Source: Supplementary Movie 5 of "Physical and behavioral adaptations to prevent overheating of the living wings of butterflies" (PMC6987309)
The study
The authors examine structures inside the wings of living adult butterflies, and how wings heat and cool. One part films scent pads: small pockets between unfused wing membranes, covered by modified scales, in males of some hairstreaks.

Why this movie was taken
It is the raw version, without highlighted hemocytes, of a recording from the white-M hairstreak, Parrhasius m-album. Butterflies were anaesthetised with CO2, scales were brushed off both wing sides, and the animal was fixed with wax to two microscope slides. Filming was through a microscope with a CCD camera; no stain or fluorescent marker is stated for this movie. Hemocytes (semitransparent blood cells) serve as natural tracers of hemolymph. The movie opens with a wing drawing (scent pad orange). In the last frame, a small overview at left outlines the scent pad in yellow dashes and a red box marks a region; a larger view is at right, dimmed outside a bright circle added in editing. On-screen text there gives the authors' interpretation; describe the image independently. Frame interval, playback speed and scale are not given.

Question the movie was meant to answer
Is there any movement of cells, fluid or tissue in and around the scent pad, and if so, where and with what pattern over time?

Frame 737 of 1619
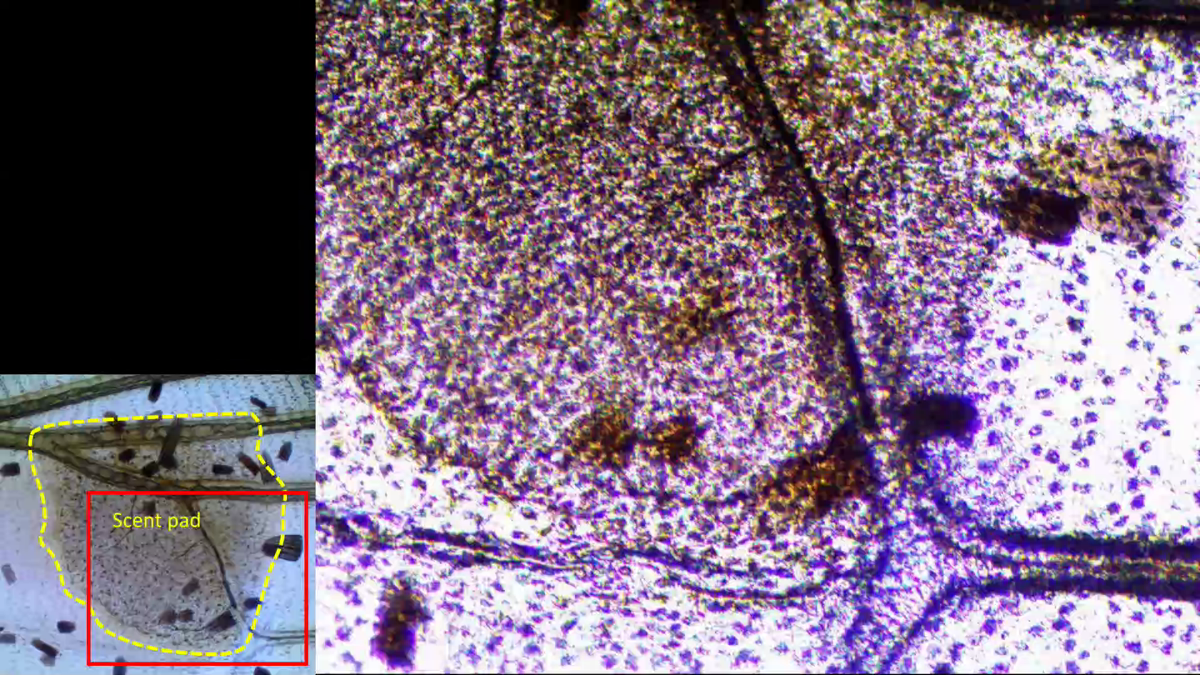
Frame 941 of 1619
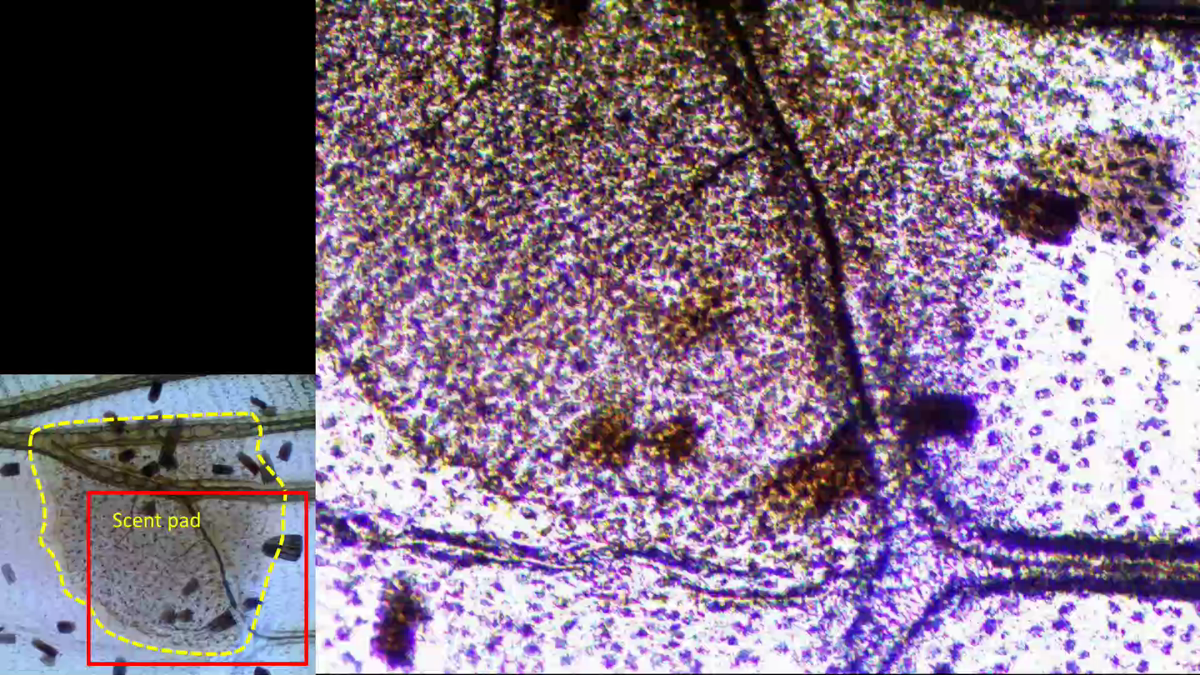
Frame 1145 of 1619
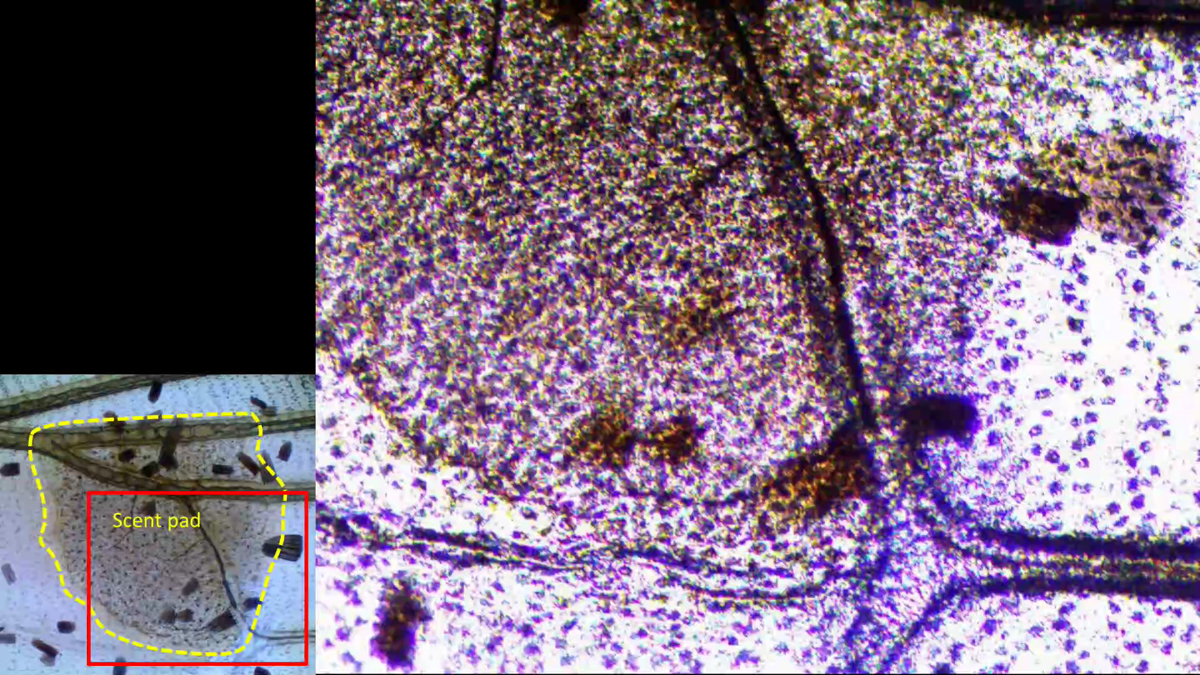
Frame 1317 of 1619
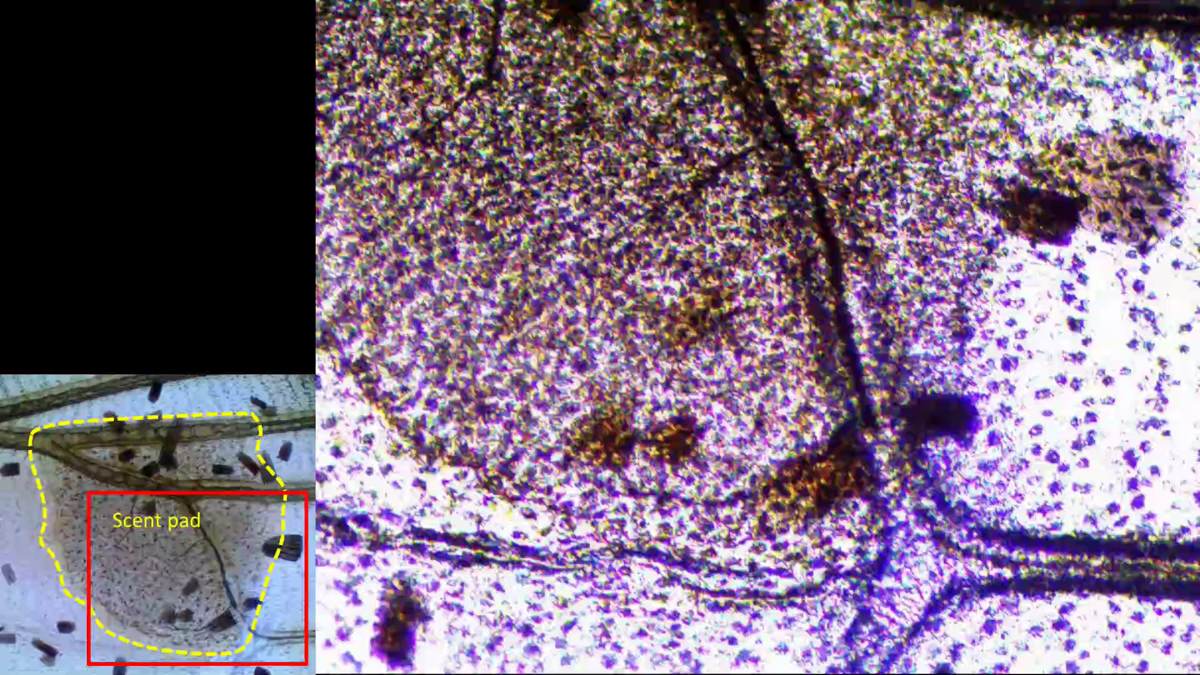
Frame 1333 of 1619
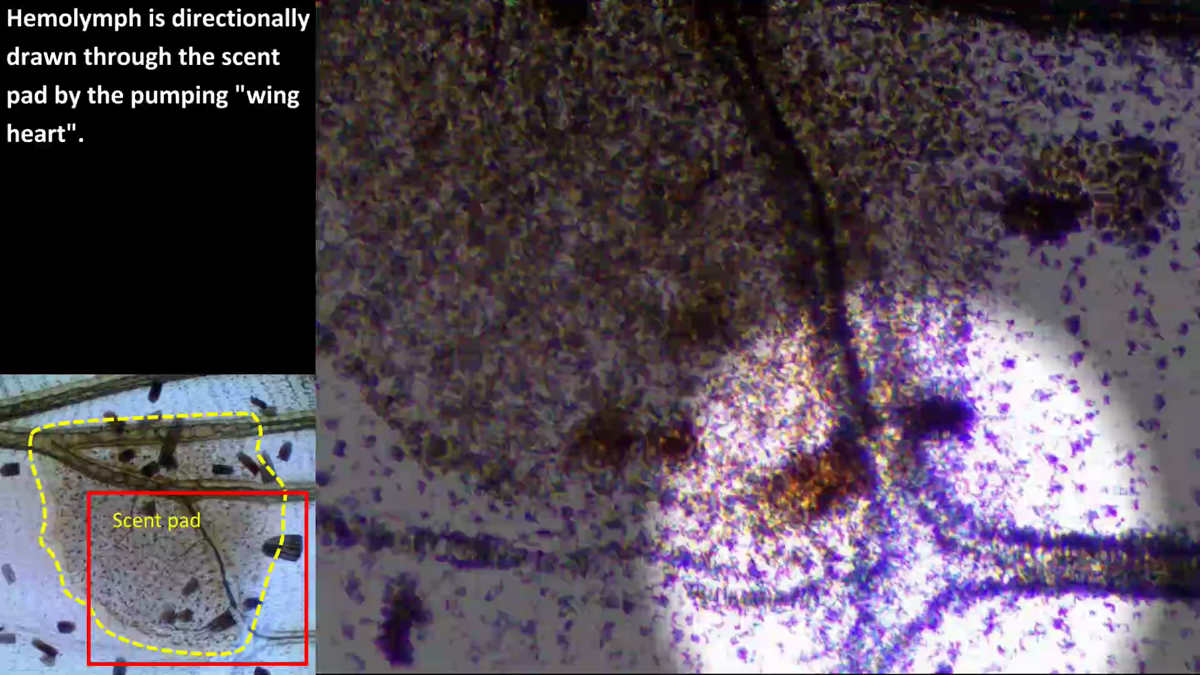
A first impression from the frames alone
A pulsating organ in the wing blade, at the exit of the scent pad. Notes from the frames: the junction's texture draws together and spreads about every 22-23 frames, while the pad margin, stray scales and clear membrane stay still. A beat this local argues against whole-wing shaking. Established knowledge: wing pulsatile organs of other insects lie in the thorax, so a pump far out in the blade is unusual. Inference: contractile tissue here draws hemolymph out of the pad. The caption says the same, but a compliant junction moved by a pulse from elsewhere is not excluded.

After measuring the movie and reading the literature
Beating vein junction beside a butterfly's scent pad
In one filmed hairstreak butterfly, a vein junction at the outlet of the wing's scent pad beats very regularly, as the source paper already reports under the name "wing heart"; whether the junction pumps with its own muscle or is moved by a pulse from elsewhere was not tested.

What cannot be settled comes first. Whether the junction contains muscle, and whether it beats without the thorax, needs staining and an isolated wing; the movie has neither, and I found neither in the paper. There is one animal and no independent replicate: Movie 4 is the same recording, and the Satyrium movie shows no beat at its exit corner, where the marked heart is probably out of view.

The scent pad is a hemolymph-filled pocket in the wing that drains at its outer rear corner into a triangular vein junction. In both clips that show this junction, its image follows one rhythm: 22.8 frames for about 25 cycles, then 22.4 frames for about 12. The video's keyframe cycle is 13 frames and field-wide, and the closing clip is not a short loop. Beat power covers 40-45% of junction pixels and 0.0% of pad, membrane and stray-scale boxes, so the wing is not shaking.

Two parts of the first description do not hold as written. The beat is strongest at the junction but reaches further: a band under the pad margin shares it, and the upper-field clip shows it faintly in the inflow vein and tracheae. And drawing together was not recovered: motion is mostly a fraction of a pixel, and a simple contraction fits 5-7% of it.

Timing does not name the source. The near outer vein and the band lag the core, but the trachea stem and rear stem lead slightly and the far outer vein lags less than the near part; these are sub-frame differences without error bars. Hemocytes in the pad drift toward the exit, but their speed varies only weakly with the beat, more clearly far from the exit than near it; close to the exit the test could not have detected even a 50% modulation. I put local contractile tissue at about 50% and passive motion at about 45%.

The source paper already has the main finding. Its text names a wing heart beating a few dozen times per minute, Fig. 2b circles this junction, and the supplement suggests its function. "Endogenously" is the authors' word; I found no test of it. Pumps in the grasshopper wing, the nearest other study I opened, lie in the thorax (PMC10036482), so a pump in the blade would be unusual, but that claim is the authors'.

Left as new is only the faint spread of the rhythm beyond the junction in one animal. Filming while the wing is cut from the thorax, then staining the junction for muscle, would decide the cause.

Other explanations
1. Compliant, thin or better-focused junction moved passively by a pulse from the dorsal vessel, thoracic wing heart or tracheae: about 45%. For: the same rhythm is faintly present far from the junction, including the inflow vein; the trachea stem leads; pulsatile wing flow drawn by thoracic wing hearts is known in other insects (PMC10036482). Against: large excess at the junction; the band and near outer vein lag it. Untested.
2. Local contraction tugging distant veins mechanically or by pressure: a version of the best explanation, compatible with the remote beat; untested.
3. Whole-wing shaking or drift: under 2%; 0.0% of pixels in the membrane and scale boxes.
4. Keyframe or loop artefact: under 2%; different period, field-wide, and the pad does not repeat.

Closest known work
PMC6987309 (source; passages read and Fig. 2 opened): same recording, same junction, same wing-heart claim. Left as new: only the spread of the rhythm beyond the junction and its small phase differences.
PMC10036482 (opened, passages; grasshopper wings): pulsatile flow at 0.21-0.81 Hz in much of the wing, drawn by thoracic wing hearts; cites the source for these hairstreaks. Same: rhythmic wing circulation. Differs: pumps in the thorax, other order.
PMC8444497 (opened, passages; Lepidoptera wing veins): cites the source, discusses tidal flow and wing hearts in small early moths. Differs: no scent-pad pump in the passages read.
PMC4094452 (search abstract only, not opened): accessory pulsatile organs in the cricket ovipositor; an auxiliary heart in another appendage.

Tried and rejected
Short loop in the closing clip: rejected, the pad does not repeat. Keyframe artefact: rejected. Wide-window optical flow: too coarse, repeated with a small window. Space-time correlation for flow in the outer vein: best shift 0 px, so flow there is unmeasured and the drain could not be tested. Hemocyte steps near the exit: too insensitive. Satyrium exit corner: no beat, but the heart may be out of view. Outward travelling wave: considered, not supported, because the far outer vein lags less than the near part and the rear stem leads. Beats per minute: not computed; the frame rate of this movie is not stated.

